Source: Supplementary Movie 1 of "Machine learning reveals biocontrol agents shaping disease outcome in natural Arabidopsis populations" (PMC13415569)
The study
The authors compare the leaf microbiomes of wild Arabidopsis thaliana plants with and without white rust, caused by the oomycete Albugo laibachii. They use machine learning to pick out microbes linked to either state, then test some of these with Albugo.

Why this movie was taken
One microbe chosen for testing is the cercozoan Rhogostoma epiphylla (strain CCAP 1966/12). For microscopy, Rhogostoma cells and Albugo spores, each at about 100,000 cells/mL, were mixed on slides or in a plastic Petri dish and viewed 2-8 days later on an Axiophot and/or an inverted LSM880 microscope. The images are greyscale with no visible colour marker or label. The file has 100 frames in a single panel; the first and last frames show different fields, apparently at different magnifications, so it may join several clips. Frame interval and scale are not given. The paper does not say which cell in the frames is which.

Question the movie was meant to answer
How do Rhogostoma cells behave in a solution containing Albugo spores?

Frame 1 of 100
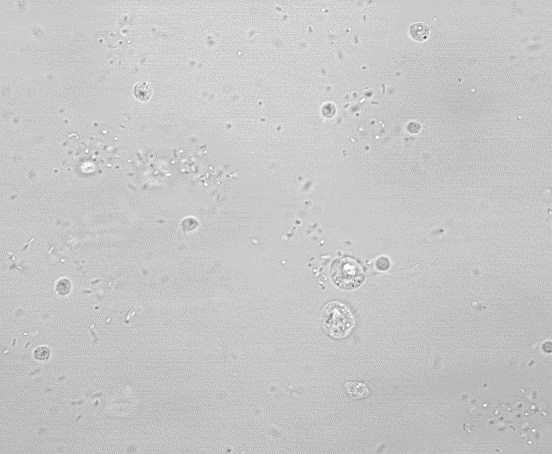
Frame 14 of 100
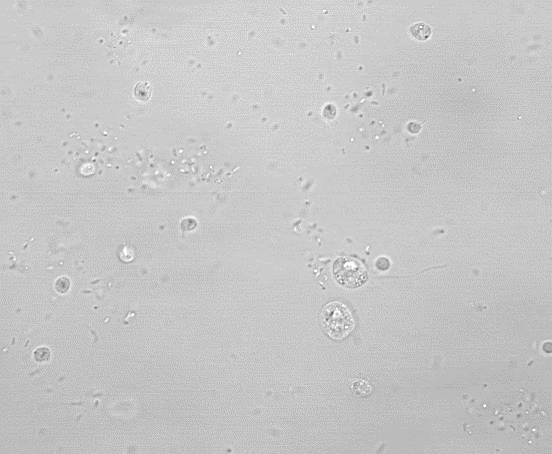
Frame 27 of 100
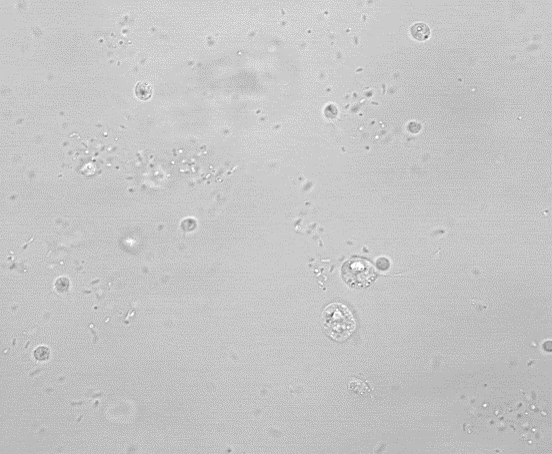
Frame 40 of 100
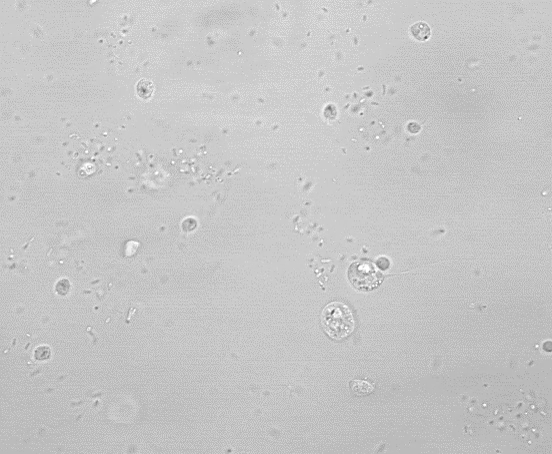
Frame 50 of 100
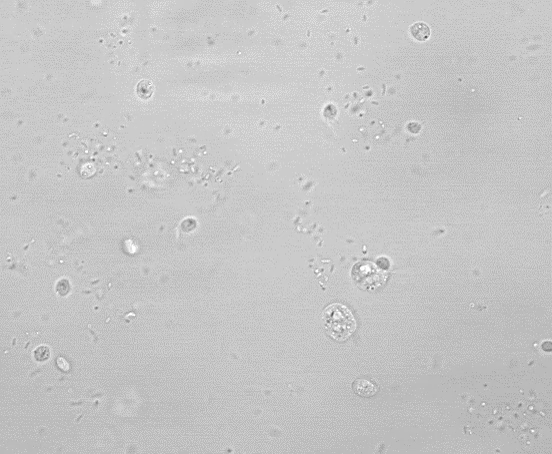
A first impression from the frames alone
A large, granule-packed cell creeps with a long whipping thread at its leading end. Seen: a thread about twice the cell's width sweeps, curls and straightens while the body advances, leaves its bacteria behind and presses past a fixed neighbour. In frames 9 and 12 the thread meets the large cell's own margin, well clear of the neighbour. Known: Rhogostoma is described as creeping with filopodia. Inference: the cell may be a different gliding flagellate or an Albugo zoospore, or else Rhogostoma bears an undescribed, strongly bending appendage. A less likely option is that the thread belongs to the small neighbour and pulls the large cell toward it.

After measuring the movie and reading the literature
A labelled "feeding filopodium" whips like a flagellum
One creeping cell that the paper labels as the amoeba Rhogostoma, with a feeding thread beside a small cell, in fact carries one long thread that moves with its own body and usually changes position from one frame to the next, as the threads of a small flagellate-like cell in the same file do and the slow feeding threads there do not.

First, what cannot be tested: there is no frame interval, no tubulin or actin label, no identification of the cell and no second movie. The finding rests on 1 cell in 1 clip.

That granular cell, about 10 um wide, creeps 21 px (about 6 um) towards a small fixed neighbour while bacteria and the cell below stay put. A single thin thread extends from its leading side. In 14 of 16 traces it was followed reliably, at 4.96-7.04 times noise against at most 2.95 in blank field. It reaches 61-80 px, about 18-24 um by the published bar.

The thread belongs to the large cell. Lines along its near part converge inside the leading part of the outline, missing by 2.6 px. They miss the neighbour's centre by 13.2 px, and the root advances about 23 px along with the cell. The reader's less likely option, that the neighbour owns the thread, is therefore rejected.

Is it a filopodium or a flagellum? In 11 of 14 frames most of the signal along the thread has gone by the next frame; in 3 it stays. In clip 2, two filopodia-like regions change slowly while a small cell with two threads changes completely between frames. After shrinking clip 2 to clip 1's scale the lag-1 correlations are 0.90, 0.92 and -0.13. The clip 1 thread gives -0.01 to 0.09, like the two-thread cell. Measurements against: clip 1's signal is small, intervals may differ between clips, and the near segment turned 5 degrees or less in 4 of 6 adjacent pairs (28 and 13 degrees in the others). So a slowly waving filopodium remains possible, about three in ten.

The paper labels this cell Rhogostoma and the thread a filopodium, with a legend about feeding on other microbes or zoospores (Supplementary Fig. 7c). The crop cuts the thread off beside the neighbour, so it resembles a bridge. In the movie the thread sweeps freely, and I saw no capture through it. Described Rhogostoma filopodia branch and anastomose.

I favour a flagellum-like appendage (0.65), most likely on an unidentified creeping flagellate (about 0.5). A flagellated Rhogostoma stage, in an order with flagellated members, gets 0.1. Cause, structure and species are inference. The practical value is a caution about one labelled image, not a general statement about Rhogostoma feeding or its protection against Albugo.

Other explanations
(1) Waving, unbranched Rhogostoma filopodium, the authors' label: about 0.3. For: label, size, root in one place as an aperture would give, small adjacent turns in 5 of 6 pairs, unknown interval. Against: turnover unlike the two filopodia-like regions in clip 2; similar length in all 14 traces (though tips were chosen by eye).
(2) Rhogostoma with a true flagellum: about 0.1 (part of the 0.65). For: related Cryothecomonas and Protaspa are flagellated. Against: none in the Rhogostoma diagnoses read.
(3) Albugo zoospore: about 0.05. Expected two flagella and swimming (established knowledge, not tested here); seen one thread and slow creep, 2-8 days after mixing.
(4) Thread rooted in the neighbour: under 0.05; the lines miss its centre by 13.2 px and the root moves with the large cell.
(5) Drift or scan artefact: under 0.03. Scan lines suggest raster scanning, so thread shape may be skewed (inference).

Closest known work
Nearest: PMC7463998 (opened): 16 Rhogostoma strains including R. epiphylla; active creeping and branching, anastomosing filopodia from a basal slit. Same: creeping, size under 15 um. Differs: no single whipping thread or flagellum in passages read. PMC13415569 (opened): same cell and thread, called filopodium; motion and moving root not described. PMC11822875 (opened): Katarium, branched filopodia, straight extended ones in floating cells; names Cryothecomonas and Protaspa as flagellated. PMC6133090 (opened, passages): cercozoan gliding on the posterior cilium. PMC5031217 (opened, passages): Rhogostoma on leaves, no behaviour. Original R. epiphylla description (Dumack et al. 2017) not found in the open set, not read. What is left as new: only that 1 thread labelled as a filopodium in this paper behaves more like a flagellum.

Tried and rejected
Automatic thread segmentation picked up noise. Angular kymograph: control cell scored higher than the thread cell, contaminated by the moving body. Ridge-extent detection: thread window 35 of 50 frames at 15 px or more, but blank windows 26 and 27 of 50, so uninformative; at 40 px or more 9 against 2 and 0. Straight-line detection from the moving root: 33 of 50 frames, but frames 1-13 mostly locked onto bacteria at about -78 deg, so its median turn of 2 deg is not used. Variance segmentation merged cell and bacteria. First persistence test in clip 1 too near noise, repeated with band-pass. No speed or beat frequency claimed.

